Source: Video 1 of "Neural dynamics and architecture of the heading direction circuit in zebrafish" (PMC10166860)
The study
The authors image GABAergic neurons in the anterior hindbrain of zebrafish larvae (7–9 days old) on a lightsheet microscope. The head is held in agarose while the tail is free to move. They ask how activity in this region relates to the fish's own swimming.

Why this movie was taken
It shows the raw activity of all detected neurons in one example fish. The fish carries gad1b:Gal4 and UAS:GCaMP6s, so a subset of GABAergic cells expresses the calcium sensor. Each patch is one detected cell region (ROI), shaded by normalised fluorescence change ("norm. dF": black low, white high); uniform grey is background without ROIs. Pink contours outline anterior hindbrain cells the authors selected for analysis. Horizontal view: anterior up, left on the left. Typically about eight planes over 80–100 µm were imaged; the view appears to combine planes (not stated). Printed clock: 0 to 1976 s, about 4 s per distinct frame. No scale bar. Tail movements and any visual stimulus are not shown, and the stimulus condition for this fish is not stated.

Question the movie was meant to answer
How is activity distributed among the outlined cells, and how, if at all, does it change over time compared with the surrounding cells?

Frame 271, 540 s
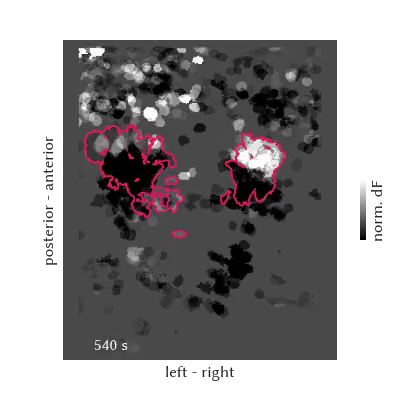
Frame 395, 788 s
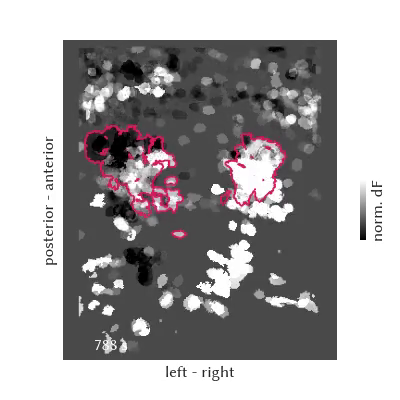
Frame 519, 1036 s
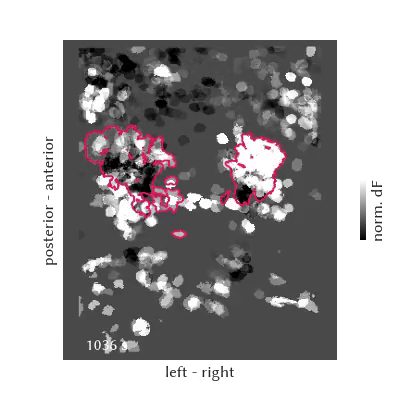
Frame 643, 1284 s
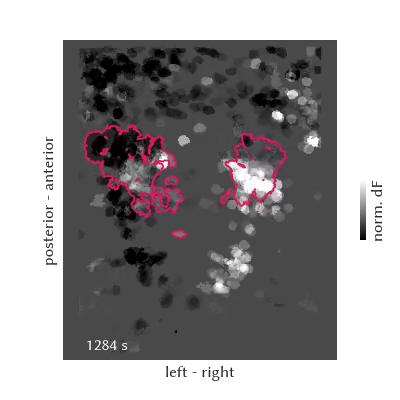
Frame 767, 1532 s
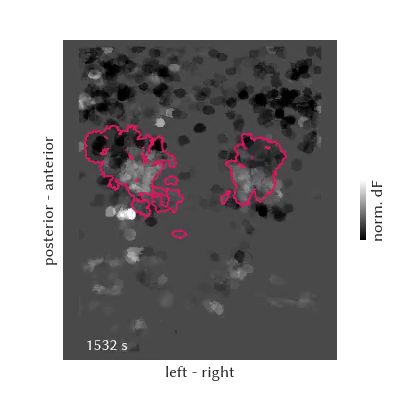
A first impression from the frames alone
The zone is held at several different positions for one to two minutes while the surroundings are mostly quiet. Seen: the same subset keeps leading for over a minute at three separate positions, with opposite cells low. At 904 and 1808 s most surrounding cells are dark. GCaMP6s decay takes seconds (established), so firing itself must persist. Inference: activity is self-sustained at many positions, which suggests a continuum of stable states rather than one left-right bistable switch. How a largely inhibitory population sustains itself is open; tonic excitation plus mutual inhibition is the simplest idea.

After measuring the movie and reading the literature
Zebrafish compass bump stays put between turns
In one head-fixed zebrafish larva, a patch of active hindbrain compass cells moves much less while the fish is not swimming, staying nearly still in two of the three periods flagged; the source paper already describes and plots this for the same fish.

What could not be tested comes first: nobody perturbed these cells in what I read, the stimulus and gaze for this fish are not shown, and both movies that can be measured are the same fish. Self-sustained activity and a continuum of states are therefore inferences.

The outlined cells are GABAergic neurons of rhombomere 1 that the source paper describes as a heading-direction ring. I turned the pixels inside the outlines into a network phase; two components carry 81% of variance. Two of the three flagged holds are steady, within 0.46-0.47 rad. The middle one wanders 1.2 rad. Only the third is steadier than block-shuffled phase steps would give (p = 0.003; the others 0.22 and 0.71). A blind search finds eight holds of a minute or more, no more than shuffling gives. 'Surroundings mostly quiet' is true of one window of three, and clipping and selection make the opposite cells look darker than they need be.

The link to behaviour is stronger. Extended Data Fig. 5a shows this fish's tail for the whole session. Hold 1 has no swims, hold 2 none until about 950 s, and hold 3 one left swim near 1815 s. Phase changes by a median of 0.17 rad per 20 s in swim-free windows read by eye, against 0.98 rad elsewhere (p = 0.007). This fits an integrator that holds its value between turns. It is a leaky or drifting hold: in the longest swim-free stretch, 1368-1544 s, the phase moves 2.69 rad while the bump weakens. Indicator decay cannot explain hold 1, which does not fade over 72 s. Gaze or motor-related input may contribute: the paper shows saccade-related phase shifts without swimming, and left caudal cells decay slowly in hold 1. Several positions argue against a left-right switch but do not prove a continuum.

None of this is new. The paper says the phase is stable when the fish is not moving and that the bump persists for tens of seconds over the same part of the network. It plots this fish's holds, no-swim drift in 31 fish and the slow loss of bump amplitude after swims, and proposes reciprocal inhibition with a possible excitatory habenular drive, much as the reader did. The older ARTR work in neighbouring rhombomeres is a left-right relative. That position may outlive amplitude rests on two of eight holds, with contrary evidence. Low interest: a fair rediscovery of the paper's main finding.

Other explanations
1. Slow random drift without true stability: about 15%. For: hold count and two of three holds are within block-shuffle range; large swim-free drift at 1368-1544 s. Against: swim-free phase change is about a sixth of the rest; the paper's no-swim histograms centre on zero change over 25 s in 31 fish (Fig. 3c).
2. Position kept by an outside persistent input (gaze, or motor cells of rhombomeres 2-3): about 20%. For: the paper shows phase shifts with saccades in a no-swim period (Fig. 4d); left caudal cells decay slowly in hold 1. Against: phase stays within 0.46 rad while they fade. Gaze is not shown for this fish: untested.
3. Indicator decay after a burst: about 3%. For: hold 3 fades after the 1716 s burst. Against: hold 1 does not fade; fitted tau in hold 3 about 100 s.
4. Constant visual stimulus: about 7%. Stimulus for this fish is not stated. The paper reports no modulation and similar tracking in closed and open loop (Fig. 4a, Extended Data Fig. 6).
5. Left-right bistable switch: about 3%; against, intermediate positions.
6. Display or selection artefact: about 3% for persistence, larger for how dark opposite cells look.
These percentages overlap (1 and 2 can coexist with the best explanation).

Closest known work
PMC10166860 (opened; nearest): the source. Same fish, same persistence, same inference of a ring attractor with inhibition and possible external excitation. Left as new: only the per-hold shuffle statistics here, which weaken two of the three holds.
PMC4841782 (opened): ARTR, rhombomeres 2-3; glutamatergic and GABAergic clusters, possibly mutually inhibitory, slow left/right alternation. Differs: turn bias, not many positions.
PMC6989593 (opened by keyword; only references returned, so not used as evidence).
PMC10171858, PMC9286743, PMC5306390 (abstracts in search results only): ARTR persistence model; fly ring attractor models.

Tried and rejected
Whole-session phase persistence as evidence: rejected. A same-method phase from rostral cells has lagged cosine 0.26 at 40 s and 0.28 at 60 s, against 0.25 and 0.18 for the outlined cells, although its first two PCs hold only 18% and 12% of variance. Single-pixel autocorrelation is longer inside at 12 s (0.59 against 0.32 tectum, 0.32 left caudal, 0.48 right caudal) but 0.14, 0.12, 0.12 and 0.18 at 60 s.
Hold count as evidence: rejected, not above shuffle.
PCA without removing the mean gave a third, global component of 17%.
A wrong clock: excluded by the match to Fig. 1h and Video 2.
An earlier draft gave a three- to four-fold amplitude fall in hold 3; averaged ends give 2.6-fold.
Literature searches found no later paper on this network.

